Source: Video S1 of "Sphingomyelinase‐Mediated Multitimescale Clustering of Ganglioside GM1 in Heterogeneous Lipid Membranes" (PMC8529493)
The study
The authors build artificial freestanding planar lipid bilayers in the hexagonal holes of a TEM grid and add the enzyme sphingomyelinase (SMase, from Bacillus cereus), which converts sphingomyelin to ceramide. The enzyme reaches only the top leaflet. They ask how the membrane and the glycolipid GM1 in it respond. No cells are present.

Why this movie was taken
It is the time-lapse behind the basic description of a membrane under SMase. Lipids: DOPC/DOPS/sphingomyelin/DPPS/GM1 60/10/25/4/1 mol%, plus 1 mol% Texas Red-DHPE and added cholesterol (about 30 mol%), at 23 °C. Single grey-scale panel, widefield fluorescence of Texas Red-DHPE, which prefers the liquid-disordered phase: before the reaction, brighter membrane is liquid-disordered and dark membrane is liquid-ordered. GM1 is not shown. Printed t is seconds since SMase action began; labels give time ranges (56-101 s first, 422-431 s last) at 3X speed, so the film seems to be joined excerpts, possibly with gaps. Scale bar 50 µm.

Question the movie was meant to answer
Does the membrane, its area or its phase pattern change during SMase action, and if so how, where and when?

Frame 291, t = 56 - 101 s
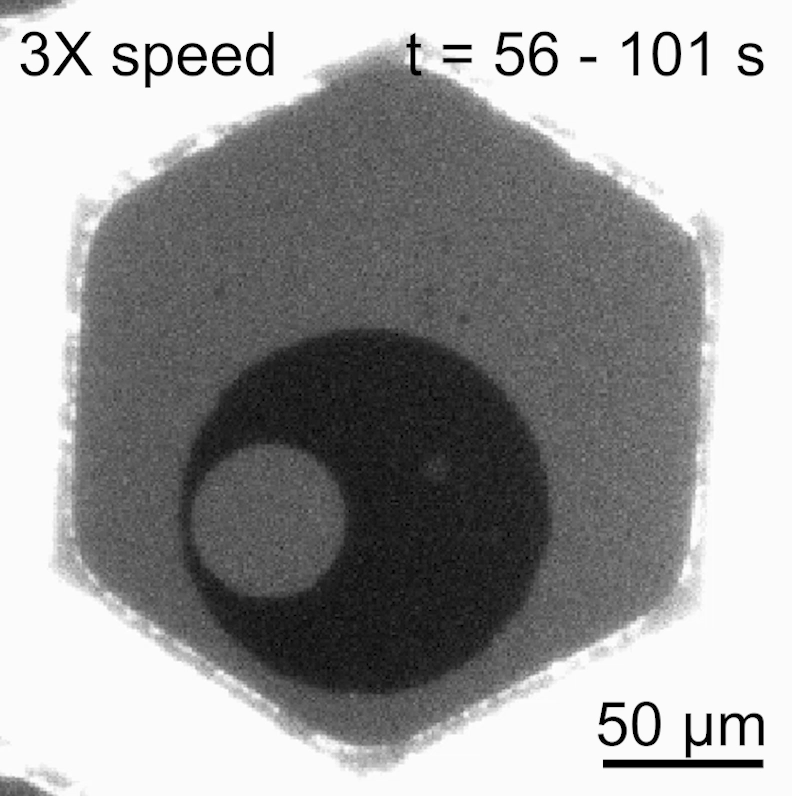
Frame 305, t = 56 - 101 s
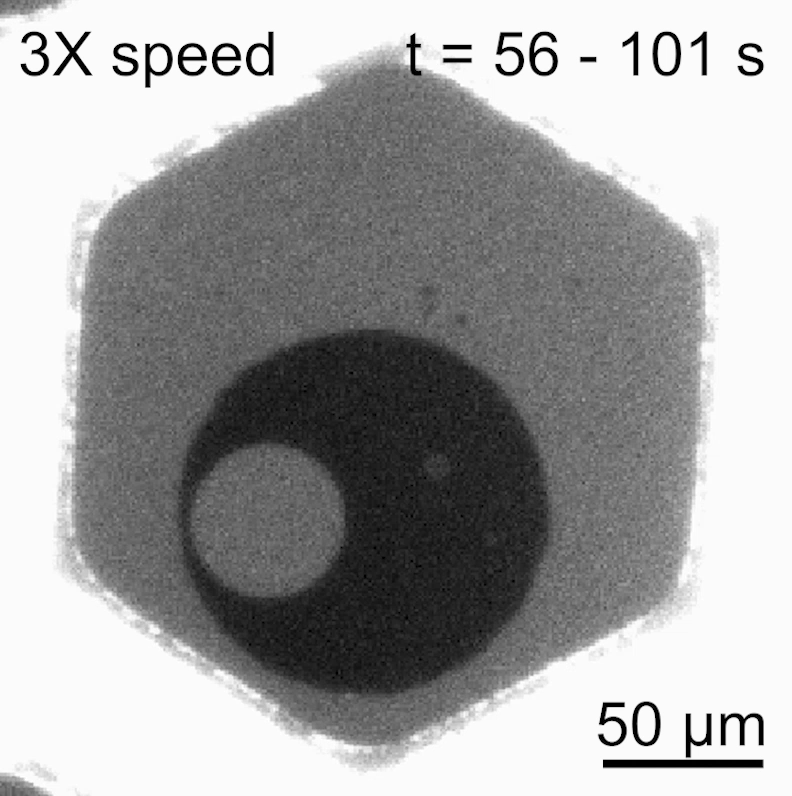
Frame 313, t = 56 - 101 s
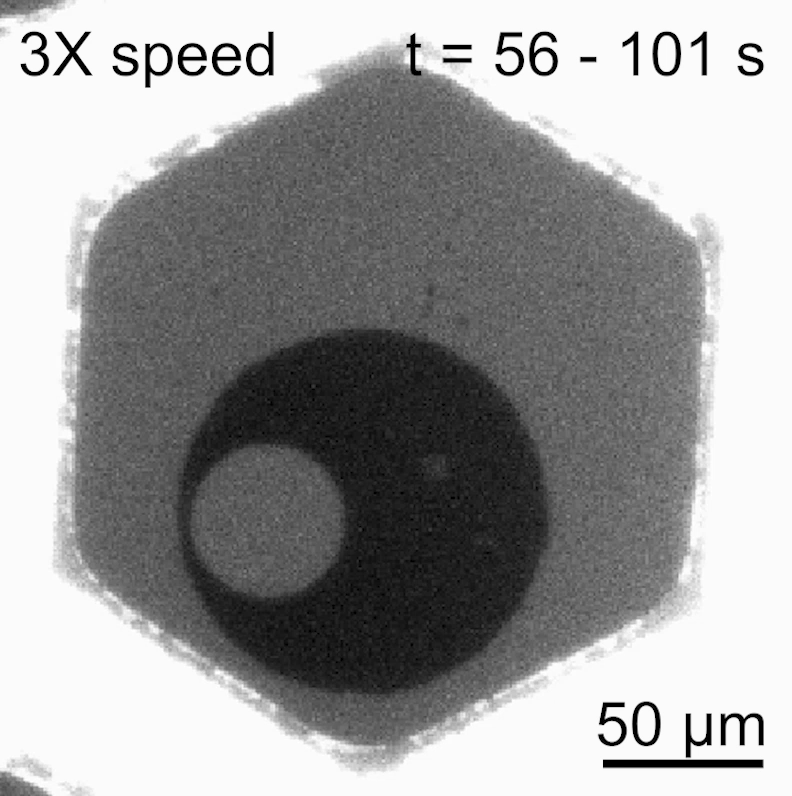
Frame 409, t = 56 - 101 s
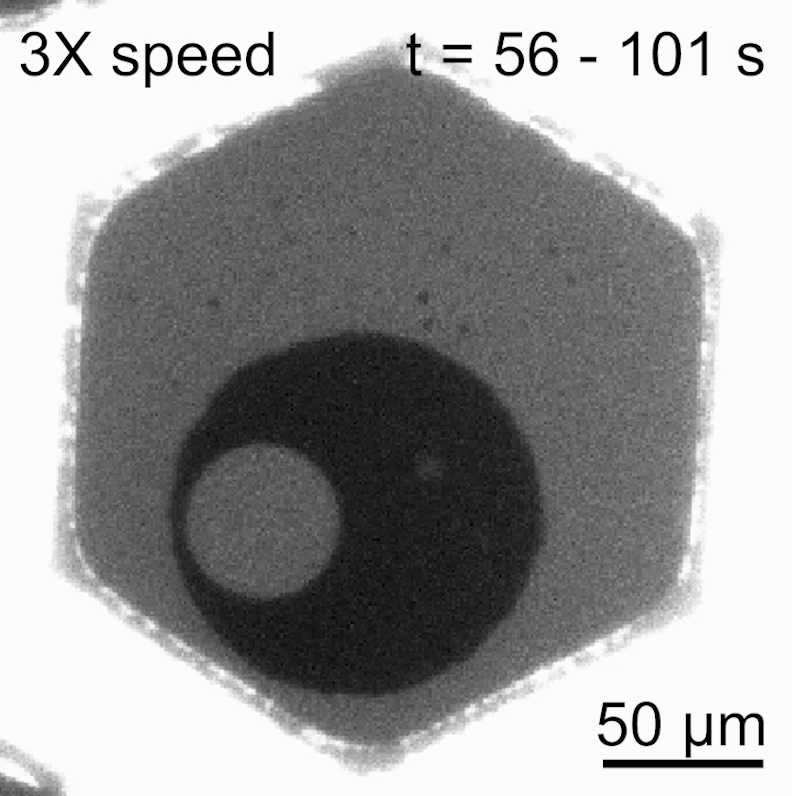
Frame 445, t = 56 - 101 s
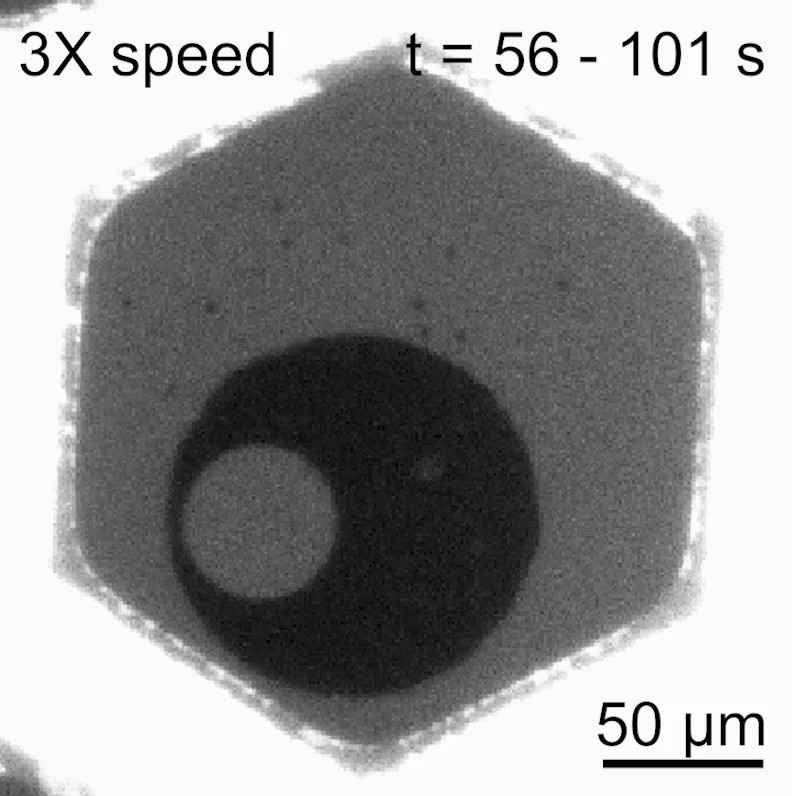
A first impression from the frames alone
One ordered domain has a faceted, then scalloped outer border but a smooth, round inner border. Seen: the outer border flattens late in the first excerpt, carries lasting corners from 140 s and is scalloped by 422-431 s. The island's border stays smooth and round apart from one touching patch. Both borders separate the same two phases and share the enzyme-exposed leaflet. Also seen: the island makes at least as many patches per area as the outside (three by 140-149 s, about five later, small numbers), so poor enzyme access or lack of ceramide there is an unlikely cause. Inference: the difference may depend on something only the outer border meets, such as contact with rim lipid, outside flow, lost area or membrane tension, or the sign of border curvature. Known from other membranes: ceramide-rich gel can have irregular contours.

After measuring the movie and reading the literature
Ordered domain roughens outside, not around its hole
In one membrane, while an enzyme converts sphingomyelin to ceramide, a dark ordered domain becomes angular and then ragged along its outer edge while the edge of the bright island inside it stays almost circular; this does not hold in general, because stills in the same paper show islands in two other membranes becoming irregular.

The cause could not be tested: there is one movie, with no ceramide or leaflet marker. What follows is geometry from one membrane and a by-eye reading of stills.

A dark liquid-ordered domain about 114 um across encloses a bright liquid-disordered island about 48 um across. Both borders start as circles. From roughly 80 s the outer border departs from its circle: its rms deviation rises from 0.24 um to 0.6 um by 101 s, 1.1 um at 140-149 s and about 2 um from 274 s. The island stays at or below 0.22 um until 179 s and reaches 0.4 um at the end, with gel patches touching its rim. A larger circle has more room to bend, so I repeated the test in 30 um arcs. The outer border still roughens (0.19 to about 0.5 um) and the island does not (0.17 to about 0.14 um). The observation is confirmed.

In the last excerpt the outer edge has a grey fringe: its 20-80% width grows from 3.1 to about 5 um, and the island's from 2.3 to 2.5-3.05 um. General defocus cannot do that. The widening is shown in 4 of 7 sectors; the lower edge was already broad at the start. The paper identifies such grey zones as delta domains, with a disordered upper leaflet over an ordered lower one.

The paper already reports the roughened interface, the uneven delta growth along it, and a probable rigid wall of ceramide gel. I found no comparison of inner and outer borders in what I read.

As a general rule the sparing of inner borders fails. Of five membranes with islands, two show it (this one and Fig S2 row 2), two contradict it and one is unclear. In Fig S2 row 5 a large island, round before, is lobed by 596 s; in Fig 2c an island is angular by 663 s. This is the refuting case the reader named. Poor enzyme access is unlikely, as the reader said: patch density is higher in the island.

A narrower pattern survives. In 4 of 4 scorable membranes, delta lies outside and is not seen around enclosed islands (Figs 2a, 5c, S2 rows 2 and 5). Perhaps delta needs a large disordered reservoir that an enclosed pocket lacks. Against this, the island's radius grew 0.9 um while the outer radius fell 1.4 um, so the inner border moved too, and one small island in row 5 ends within the delta band. Timing and chance gel contact remain serious rivals. Measuring delta width at both borders in many membranes with top-leaflet CTxB would decide it.

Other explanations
(a) Timing or chance gel contact, about 30%: the island would become irregular later. FOR: in Fig S2 row 5 a large island, round before and about the same size by eye, is lobed by 596 s and more so by 829 s with gamma patches in it; the Fig 2c low-SM island is angular by 663 s; here the island's rms doubles late with patches on its edge. AGAINST: the island still looks round at 543 s in Fig 2a.

(b) Size: smaller circles relax faster, about 7% as sole cause. FOR: the island is 2.4 times smaller. AGAINST: equal arc lengths still differ 2-4 fold late on; small Lo domains in Fig S2 rows 1-2 roughen or show delta. No exactly size-matched outer domain exists to test it.

(c) Sign of border curvature, about 4%. AGAINST: the row 5 islands. Not otherwise testable here.

(d) Poor enzyme access or no ceramide in the island, about 2%. AGAINST: patch density there is higher than outside, on few patches.

(e) Focus, tilt or splicing artefact, about 2%. AGAINST: the island edge is sharp in the same frames, 4 of 7 outer sectors widen, and the authors' stills at 388 and 543 s show the same shape. FOR, in part: lower sectors were broad from frame 1, so tilt or rim light may add to the soft lower edge.

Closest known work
Nearest: PMC8529493 (source, opened). Same: roughened Ld-Lo border, gel wall and uneven delta growth, in this very membrane. Left as new: only the measured contrast between the outer border and an enclosed island's border in this one membrane, and the by-eye outer-only delta pattern.

PMC3338491 (opened by word search). Sphingomyelinase D in vesicles gives solid/fluid domains and reshapes membranes. Differs: different product; no enclosed islands in the passages returned.

PMC11348069 (opened by word search). Same kind of hexagonal bilayer array; a peptide dissolves Lo domains. Differs: no enzyme; no inner/outer contrast in the passages returned.

PMC9415386, PMC5222840 and PMC9330320 (abstract openings only): line tension, pinning, ceramide and rafts; background.

Seven searches returned no report of an inner/outer border difference. The older supported-bilayer ceramide work cited by the source was not found by these searches and not checked.

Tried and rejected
- A first global-threshold contour failed at f1 and at f685-751, and full-circle tracing was spoilt by the thin left neck. Shape numbers come only from a check onward.
- Shape memory across all gaps: rejected, 2 of 4 beat the rotated null.
- A fringe widening all round the domain: not shown, 4 of 7 sectors. My first draft overstated this and is corrected here.
- Delayed brightening of gamma patches in the island: the darkest island patch is 0.27 against 0.49 outside at f721-751, but medians are 0.60-0.61 against 0.73-0.74 on 5-7 detections, with focus blur. Not claimed.
- The patch count outside drops at f721 with a fixed threshold because patches brighten; not a real loss.
- General rule that inner borders are spared: rejected (Fig S2 row 5, Fig 2c low SM).

